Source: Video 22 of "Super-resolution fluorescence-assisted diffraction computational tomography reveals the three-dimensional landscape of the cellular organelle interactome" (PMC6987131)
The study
The authors combine label-free three-dimensional optical diffraction tomography (ODT), which maps refractive index, with two-dimensional super-resolution fluorescence (Hessian SIM), and use it to follow organelles in living cells, mainly COS-7.

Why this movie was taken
It belongs to a set on organelle pairs and covers lipid droplets and mitochondria (matched to Fig. 5g by figure order). It is a single-panel, greyscale ODT close-up of part of an untreated cell, almost certainly COS-7, with no fluorescent label. Brightness reports refractive index difference (Δn, bar from -0.013 to 0.027). In the paper's ODT images, lipid droplets are the brightest structures, mitochondria are worm-like segments, late endosomes/lysosomes are larger and less bright vesicles, and low-index vacuoles are dark. No arrows mark the pair of interest. Clock in min:s, 00:00 to 02:25, 30 frames about 5 s apart. Lateral resolution about 200 nm; scale bar 1 µm.

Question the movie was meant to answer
How do lipid droplets and mitochondria move relative to each other, and if they meet, for how long?

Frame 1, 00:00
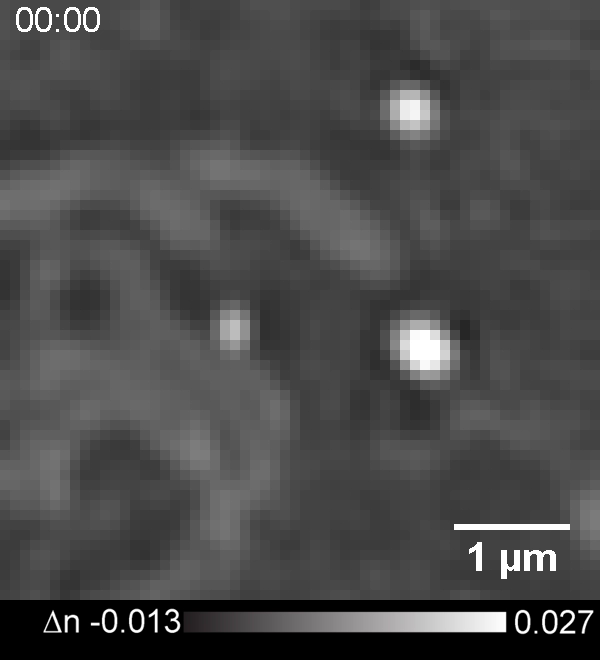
This cell stores fat in lipid droplets, cores of triacylglycerol and sterol ester under a phospholipid monolayer, and burns fatty acids in its mitochondria. In other work, droplets and mitochondria meet at contact sites where tethers such as perilipin 5 or MIGA2 can hold them, passing fatty acids to oxidation or supporting droplet growth. Both organelles can ride microtubules on kinesin and dynein, so meetings may be brief collisions or lasting attachments. The movie asks which, without any label, because dense neutral lipid has a much higher refractive index than the protein-rich mitochondria.

At the start, three compact, very high-index bodies fit lipid droplets: two about half a micrometre across lie in fairly open cytoplasm, while a smaller, weaker one sits against the mitochondrial network. That one may be a small or slightly out-of-focus droplet. The mitochondria form curved, overlapping tubules, and one long tubule ends a few tenths of a micrometre from the largest droplet. These two appear separate, so this is a near approach rather than a contact. The small droplet already appears to touch a mitochondrion, but at about 200 nm resolution, apposition cannot prove a tether, whose gap is only tens of nanometres. A single frame says nothing yet about motion.

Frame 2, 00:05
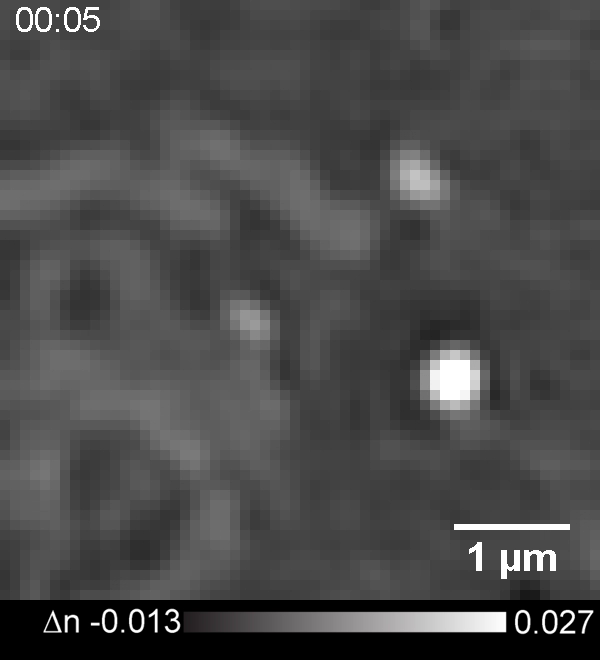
The mitochondrion and the largest lipid droplet have moved apart, while another droplet approaches the same mitochondrial end. The tubule's tip draws back about 0.3 µm as the largest droplet shifts about 0.4 µm away, widening their gap to nearly 1 µm. Nothing was holding that pair, which supports reading the first frame as a near approach. The other isolated droplet moves about 0.6 µm toward the tip, leaving a few tenths of a micrometre between them.

These shifts differ in direction while the neighbouring mitochondria largely keep their places, so the organelles move individually rather than with the whole cell. The approaching droplet averages about 0.12 µm/s, which could hide a short motor-driven run, but one step cannot exclude jostling by the active cytoplasm. Its weaker, stretched signal probably reflects movement or a focus change, not lipid loss. The small droplet shifts only about 0.2 µm and stays beside its mitochondrion, consistent with attachment or simple crowding.

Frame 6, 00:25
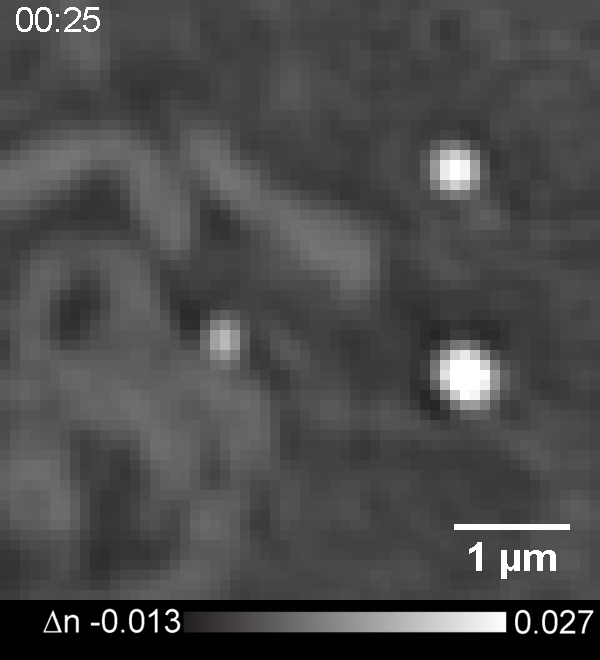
The second isolated droplet makes only a passing approach to the mitochondrion. It comes closest at 00:10, almost against the tubule's end, stays within a few tenths of a micrometre at 00:15, then moves off to roughly 0.6 µm by 00:25. Tethering may never have formed; if it did, it lasted no more than about 10 s. The droplet reverses direction repeatedly, in steps of about 0.25-0.5 µm, so jostling or short opposing motor runs fit better than the single directed run I considered. Its signal recovers, favouring focus or motion over lipid loss.

The mitochondrial tip advances again and bends toward the largest droplet, but a gap of about 0.7 µm remains. That droplet also wanders, with little net displacement. The small droplet drifts slightly off the network's edge by 00:20, then returns in one step of about 0.4 µm. It is therefore not rigidly fixed to one site, though a flexible tether or crowding could keep it nearby.

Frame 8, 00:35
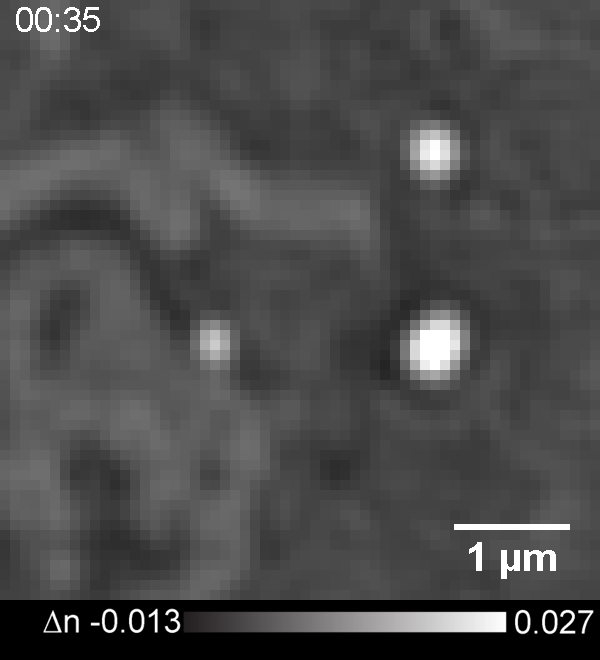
No lasting contact forms in this interval: the mitochondrion's free end swings away from the largest droplet while both isolated droplets keep wandering. By 00:30 the tubule's downward-bent tip has straightened and pivoted by about 0.4 µm, widening the gap to roughly 1 µm. The droplet then moves about 0.4 µm back toward it, restoring a gap of about 0.7 µm. The bend noted at 00:25 was therefore not a sustained advance on that droplet. The tubule's flank holds its course better than its tip, consistent with a free end flexed by motors or cytoplasmic forces.

The other isolated droplet moves off about 0.4 µm, then partly returns, ending about 0.4 µm from the tip: near again, but not touching. Its back-and-forth motion still fits jostling or short opposing runs.

The small droplet shifts only about 0.1 µm per step beside the network. A smaller particle should diffuse more freely, so this suggests local confinement, by a loose tether or by crowding.

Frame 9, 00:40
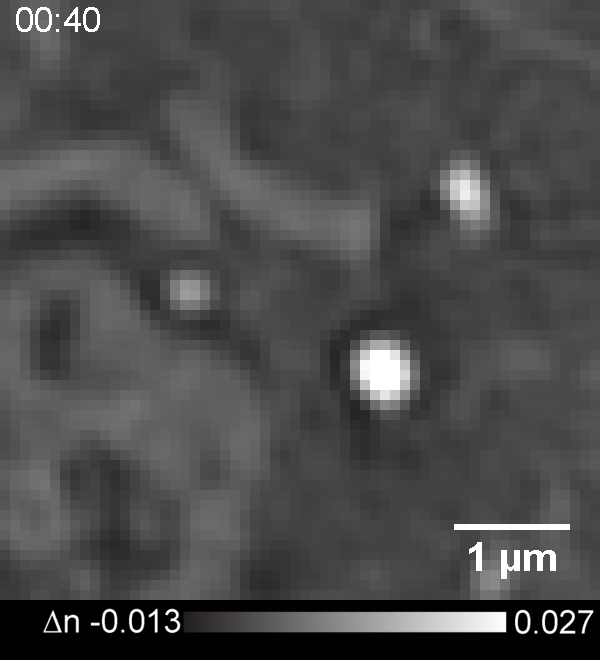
All three droplets move independently here, and none makes a lasting contact with the long mitochondrion. The small droplet changes most: it jumps about 0.5 µm off the network's edge into the cleft between that network and the mitochondria above, ending a few tenths of a micrometre from the nearest tubule. This weakens my case for local confinement at 00:35: a tight tether is unlikely, and crowding or a loose link could at most have held it briefly. Its weaker signal fits a change in depth better than lipid loss within 5 s.

The largest droplet moves about 0.5 µm to beneath the mitochondrial tip, while the tubule's free end dips about 0.2 µm. Their gap stays near 0.6-0.7 µm, so this is a change of bearing rather than an encounter. The other isolated droplet moves about 0.5 µm and is now roughly 0.7 µm from the tip, ending its second near approach. All average about 0.1 µm/s, compatible with short motor runs or active cytoplasmic jostling.

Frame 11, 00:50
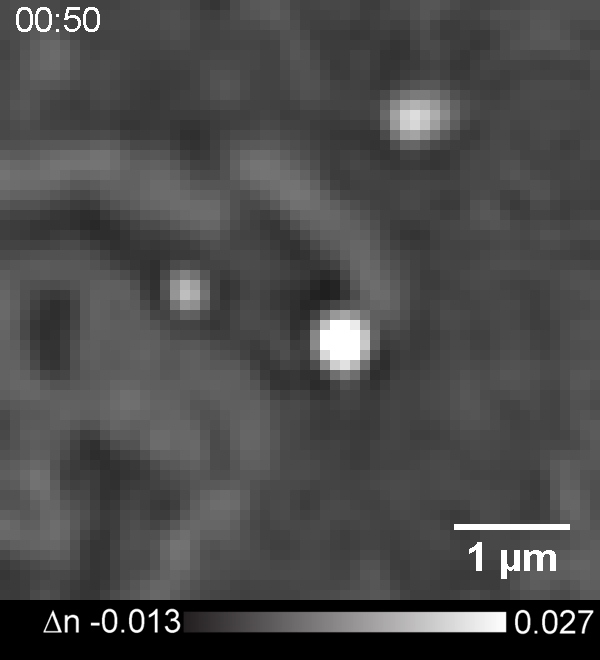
The mitochondrion and the largest lipid droplet now meet, and the mitochondrion covers most of the distance. By 00:45 its leading end has advanced about 0.8 µm to lie against the droplet, which itself shifted only about 0.2 µm. The trailing end follows by a similar amount, so the organelle probably slid lengthwise as a unit, averaging about 0.16 µm/s. That fits microtubule-based transport better than the tip flexing I favoured at 00:35, although a change in depth could also hide the trailing end.

The droplet stays beside the tip at 00:50. Over that step it moves about 0.3 µm while the tip pulls back roughly 0.2-0.3 µm in a similar direction. This shared movement is the first hint of mechanical coupling, perhaps a tether, but one step could be coincidence or common cytoplasmic flow. Apposition spans only two frames, and lipid transfer is not visible.

The other isolated droplet wanders off by another 0.6 µm or so, while the small one shifts and returns within its cleft.

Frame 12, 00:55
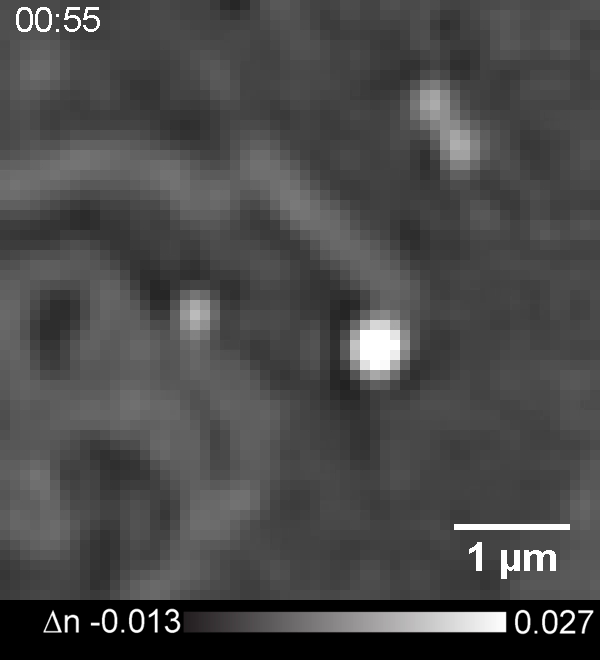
The mitochondrion and the largest lipid droplet remain together for a third frame, so their apposition has lasted about 10 s, matching the upper limit for the other droplet's earlier pass. The droplet moves about 0.3 µm, from the side of the mitochondrial tip to directly beneath its end, while the tip straightens and shifts only 0.1-0.2 µm the same way. The trailing end barely moves, so this is flexing rather than another lengthwise slide. Staying close while changing position fits a flexible tether or a droplet rolling around the tip, but not a rigid bond. Chance proximity remains possible.

The other isolated droplet now appears as two weaker lobes about 0.5 µm apart. It probably jumped while the tomogram was being acquired, giving a double image; two droplets separating is possible, but true fission would be unusual. The small droplet moves about 0.2 µm back to the network's edge, so it continues to revisit these mitochondria without settling.

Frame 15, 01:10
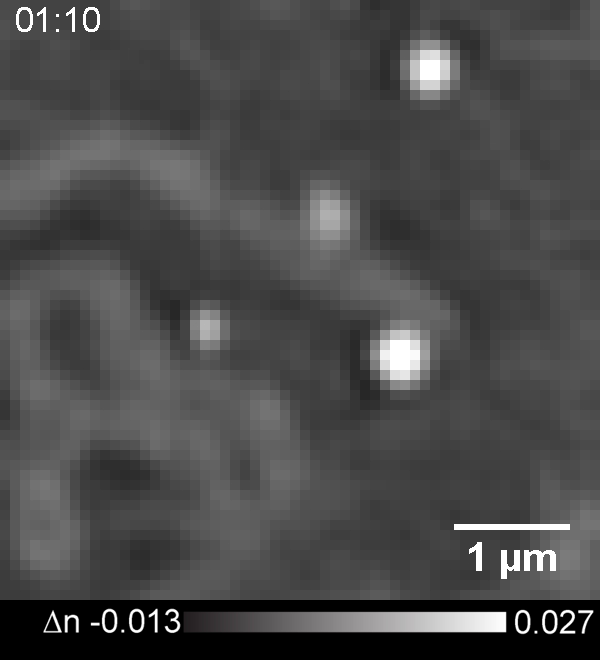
The largest lipid droplet stays against the mitochondrion throughout, extending their apposition to six consecutive frames, about 25 s, well beyond the other droplet's pass. At 01:00 the mitochondrion's tip bends around the droplet's side, then extends past it, leaving the droplet under the flank just behind the end. The droplet steps only about 0.1-0.2 µm at a time, but it made some steps this short before the meeting, so step size alone does not show restraint. Staying close while sliding around the end is the better evidence, and fits a flexible tether, crowding or a shared microtubule.

The other isolated droplet is again a single, full-strength body by 01:00, supporting a motion-induced double image over fission. It then travels about 1 µm in 5 s, compatible with a motor run.

A fourth, weaker body appears on the mitochondrion's opposite flank at 01:05 and shifts about 0.2 µm tipward by 01:10. It is probably a droplet, although a lysosome is possible. A broad bulge on the neighbouring arched mitochondrion at 01:00, gone by 01:05, may be the same body smeared while arriving; entry from another depth is equally possible. The tubule's rear stays against the arched mitochondrion in one narrow, continuous outline, but fusion cannot be distinguished from overlap.

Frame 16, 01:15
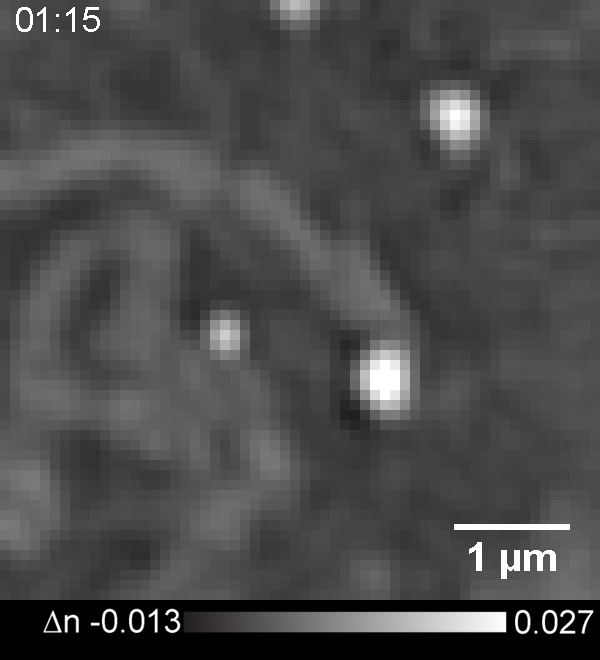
The mitochondrion and the largest lipid droplet stay together and now move together, extending their apposition to seven frames, about 30 s. The tubule swings to a steeper angle, carrying its end about 0.3 µm sideways, and the droplet shifts about 0.25 µm in a similar direction, ending beneath the tip with a faint edge of mitochondrion along its side. This second shared step strengthens the case for mechanical coupling, probably a flexible tether, although a common cytoskeletal track or local flow could move both.

The fourth body has left the flank, so its association lasted no more than about 10 s. A similar body now lies about 1.8 µm away; if it is the same one, its roughly 0.36 µm/s would fit a motor run, but loss of focus and a new arrival are equally possible. The other isolated droplet moves about 0.5 µm on its own.

The tubule's rear now shows a blunt end beside the arched mitochondrion, with a faint dip between them, favouring close apposition over fusion.

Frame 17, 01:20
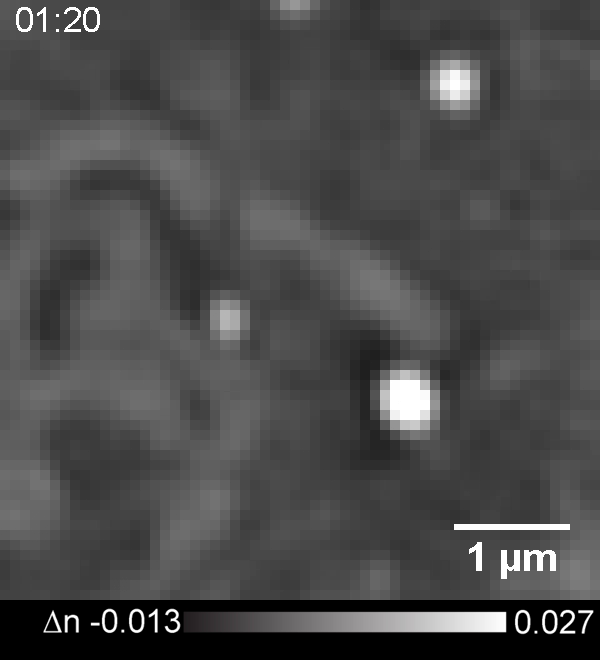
The mitochondrion and the largest lipid droplet remain close, and the swing now reverses. The tubule returns to a shallower angle, carrying its tip about 0.2-0.3 µm back, and the droplet shifts about 0.27 µm. The droplet follows only the sideways part of this swing: it also keeps moving away lengthwise, ending about 0.4 µm from where it lay at 01:10. It has therefore not simply been carried out and back. Partly shared movement over two steps fits a loose, flexible coupling, and the other droplets move differently, which argues against one wide flow. A very local flow or shared cytoskeletal element could still do this.

Their edges now look slightly looser, perhaps 0.1-0.2 µm apart. This is at the resolution limit, and the droplet's low-index halo could exaggerate the gap, so the association probably persists into an eighth frame (about 35 s).

The tubule's rear is now separated from the arched mitochondrion by a clearer gap, which fits earlier apposition or overlap, although a brief fusion followed by fission would look the same. The other isolated droplet moves about 0.3 µm farther away, and the small one shifts only about 0.15 µm at the network's edge.

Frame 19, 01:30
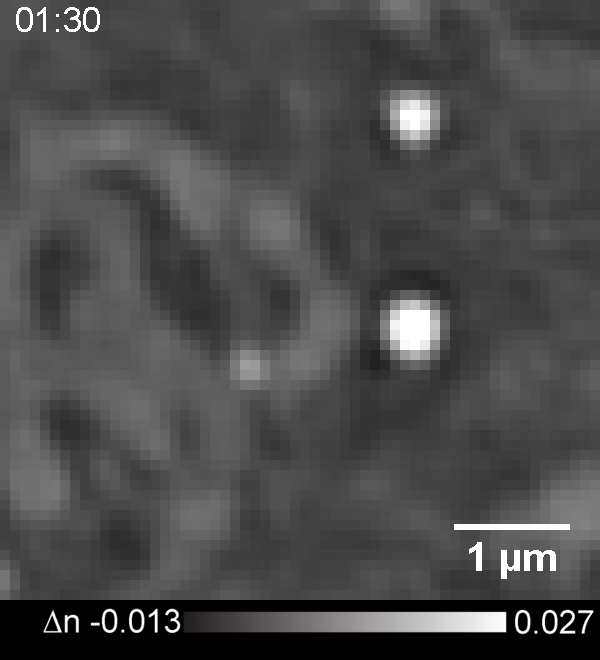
The long mitochondrion and the largest lipid droplet now appear to part, after about 40 s together (nine frames, 00:45 to 01:25). At 01:25 the tip still meets the droplet directly, so the looseness at 01:20 was not a lasting detachment. By 01:30 the tubule's free end has bent into a hook and swept back roughly 1.2 µm, while the droplet moves about 0.5 µm in a different direction. The end that held the droplet has clearly left it, although the nearest flank is only about 0.2 µm away, close to the resolution limit and blurred by the droplet's halo. Any coupling at the tip was therefore reversible, and motor pull or release of bending strain could have broken it. Partner loss could be lasting or momentary.

The hooked end now lies beside the small droplet, which moved about 0.3 and then 0.15 µm along the network's edge. The mitochondrion may thus be exchanging partners, though one frame cannot separate contact from overlap. The other isolated droplet's roughly 0.4 µm step remains independent.

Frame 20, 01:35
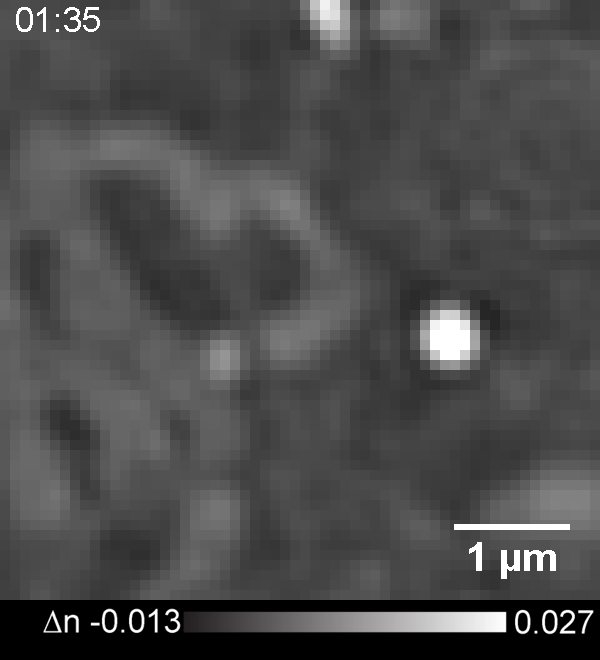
The long mitochondrion and the largest lipid droplet stay apart, so their parting at 01:30 was more than a single-frame lapse. The droplet moves about 0.3 µm farther off while the tubule keeps its hook, and the gap to the nearest flank widens to roughly 0.5 µm, now well above the resolution limit. The mitochondrion no longer follows it, as expected if any coupling has been released.

The suspected exchange of partners weakens. The small droplet shifts about 0.25 µm back along the network, leaving a narrow, fainter gap between it and the hooked end; passing proximity fits better than capture, although the gap is near the resolution limit.

The tubule's rear, already touching the arched mitochondrion again at 01:25, advances about 0.3 µm and merges more fully into one continuous outline. Fusion is possible, but apposition or overlap would look the same.

The other isolated droplet has probably travelled about 1.1 µm, if it is the stretched body now at the edge of view. That step, averaging 0.2 µm/s, fits another motor run.

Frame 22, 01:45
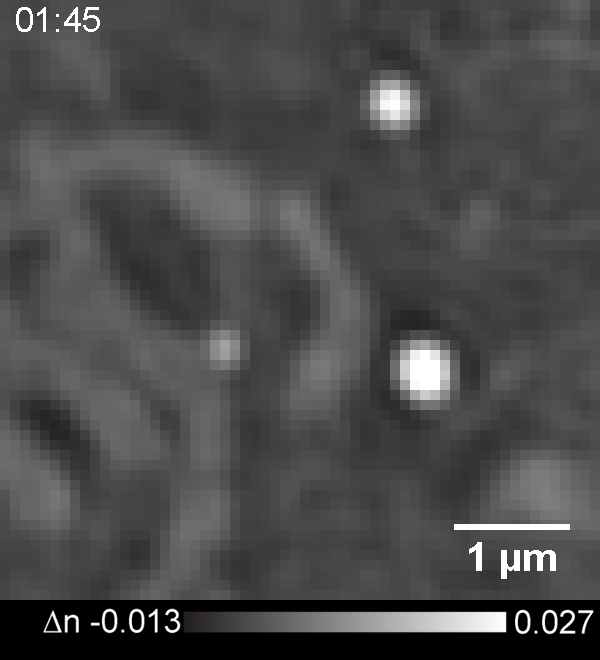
The long mitochondrion and the largest lipid droplet approach each other again but do not visibly rejoin. By 01:40 the hooked end has swung open by about 0.5 µm toward the droplet, which moves about 0.3 µm the opposite way, narrowing their gap to roughly 0.2 µm. At 01:45 the droplet scarcely moves while the end curls back, leaving about 0.25 µm to the nearest flank. The mitochondrion bends without the droplet following, so their coupling has probably not re-formed, although the droplet's halo makes a narrow gap uncertain.

The opening hook leaves the small droplet more than 0.5 µm behind, so no partner exchange lasted. Instead the small droplet has kept against the network's edge in every frame since 01:15, about 30 s, while shifting up to 0.3 µm at a time. That is a second long apposition, to a different mitochondrion, and it too allows sliding; a loose tether or confinement in the cleft would both do.

The tubule's rear shows only a faint dip where it meets the arched mitochondrion, which does not separate apposition from fusion.

The other isolated droplet, probably the stretched body at 01:35, moves back into view by roughly 0.6 µm, then another 0.35 µm. Its excursion was thus short, fitting brief opposing motor runs or cytoplasmic jostling.

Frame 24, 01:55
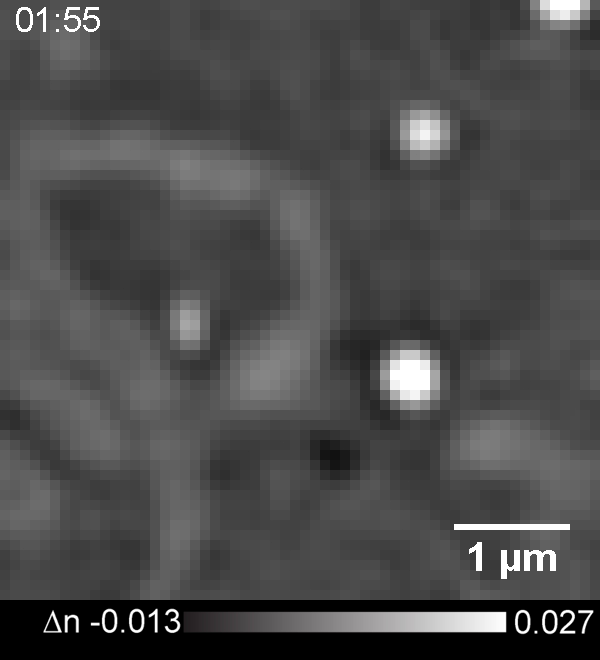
The long mitochondrion and the largest lipid droplet remain uncoupled. Their gap stays near 0.2 µm at 01:50, then widens to 0.4-0.5 µm at 01:55 as the tubule's flank shifts about 0.3 µm away. The droplet moves less than 0.1 µm per step although nothing visible holds it, so small steps alone do not show tethering.

The small droplet also leaves the network's edge: a narrow gap of about 0.15 µm opens at 01:50, ending its run of about 30 s there. At 01:55 it, the neighbouring network and the tubule's flank all shift about 0.3 µm the same way, suggesting local flow or a shared cytoskeletal pull. The other isolated droplet moves differently, arguing against whole-field drift. Co-movement can therefore arise without a dedicated tether.

The tubule's free end curls farther inward, ending about 0.4 µm from the small droplet, while its rear stays in one outline with the arched mitochondrion, so fusion remains unresolved. Another mitochondrion extends to about 0.3 µm from the largest droplet, a possible new partner. A very high-index body, probably another droplet, enters at the edge of view, and a compact low-index spot near the tubule, darker than the droplets' halos, may be a vacuole coming into focus.

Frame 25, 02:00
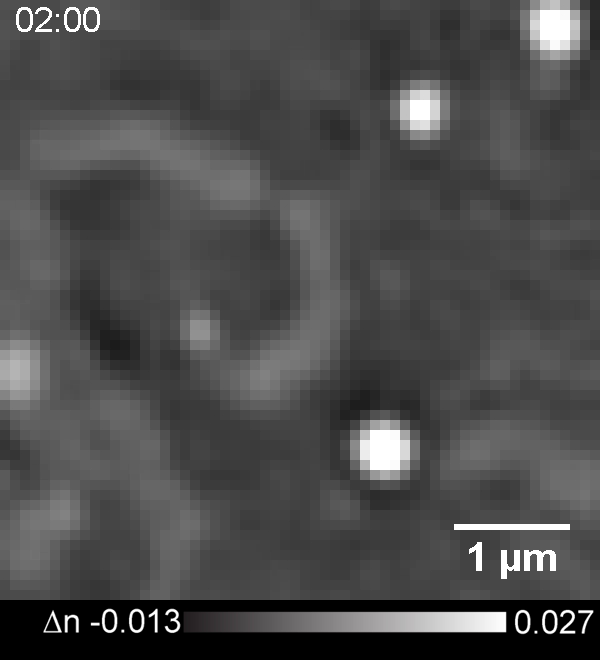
The largest lipid droplet moves away from the long mitochondrion, in a step of about 0.7 µm that leaves roughly 0.5 µm to the tubule's end. The tubule does not follow, so they remain uncoupled. At about 0.13 µm/s, a motor run or active cytoplasmic jostling could drive it. The droplet now sits level with the other mitochondrion's end, still about 0.2-0.3 µm away, so a new partnership is not established.

The mitochondrial network withdraws from the small droplet, which shifts only about 0.1 µm, further evidence against a firm tether there. The long tubule's curled end extends a faint edge toward this droplet, making renewed contact possible but unresolved.

The junction between the tubule's rear and the arched mitochondrion narrows and fades but stays above the surrounding cytoplasm. It is a pinch rather than a clean separation, and does not decide between apposition and fusion. The newly arrived high-index body is now fully visible as a compact droplet. The low-index spot near the tubule has gone, while a more elongated low-index patch now lies in the cleft between the small droplet and the network. Overlapping halos or a vacuole partly in focus could produce it; nothing links it securely to the earlier spot.

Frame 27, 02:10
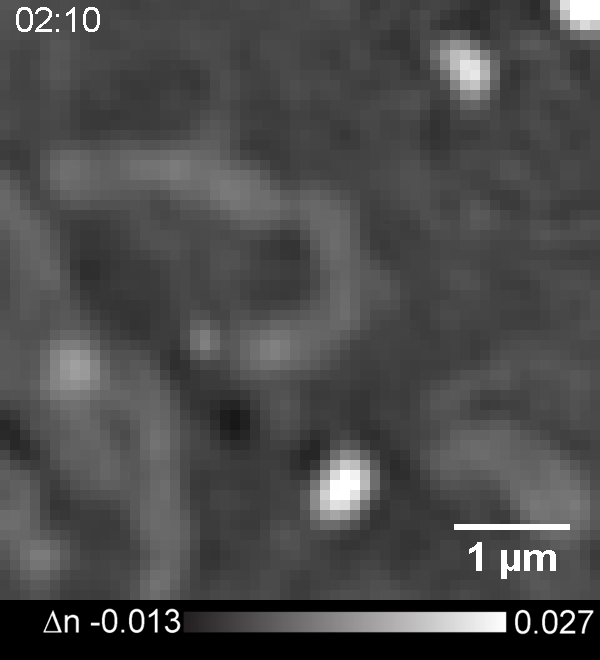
The long mitochondrion briefly meets the small lipid droplet, while the largest droplet leaves both mitochondria. By 02:05 the tubule's curled end reaches the small droplet in one continuous outline, confirming the approach hinted at 02:00. By 02:10 a faint gap of 0.1-0.2 µm has reopened as the droplet moves about 0.2 µm, so this resembles the passing proximity at 01:30 more than capture, although a loose link cannot be excluded.

The largest droplet steps about 0.2 µm, then 0.5 µm, widening its gaps to roughly 0.75 µm from the long tubule and 0.4 µm from the other mitochondrion. No new partnership formed.

The two isolated droplets, over 1 µm apart, move in similar directions in both steps while the arched mitochondrion moves differently, suggesting local flow or a shared cytoskeletal pull. The tubule's rear stays joined to the arch, and their junction is again stronger, leaving fusion unresolved. A moderately high-index body, possibly a lysosome, shifts about 0.4 µm onto the network.

The low-index patch adjoins the small droplet at 02:05, and at 02:10 a compact low-index spot, probably a vacuole, lies between the small and the largest droplets. They may be one body moving through the focal plane or several.

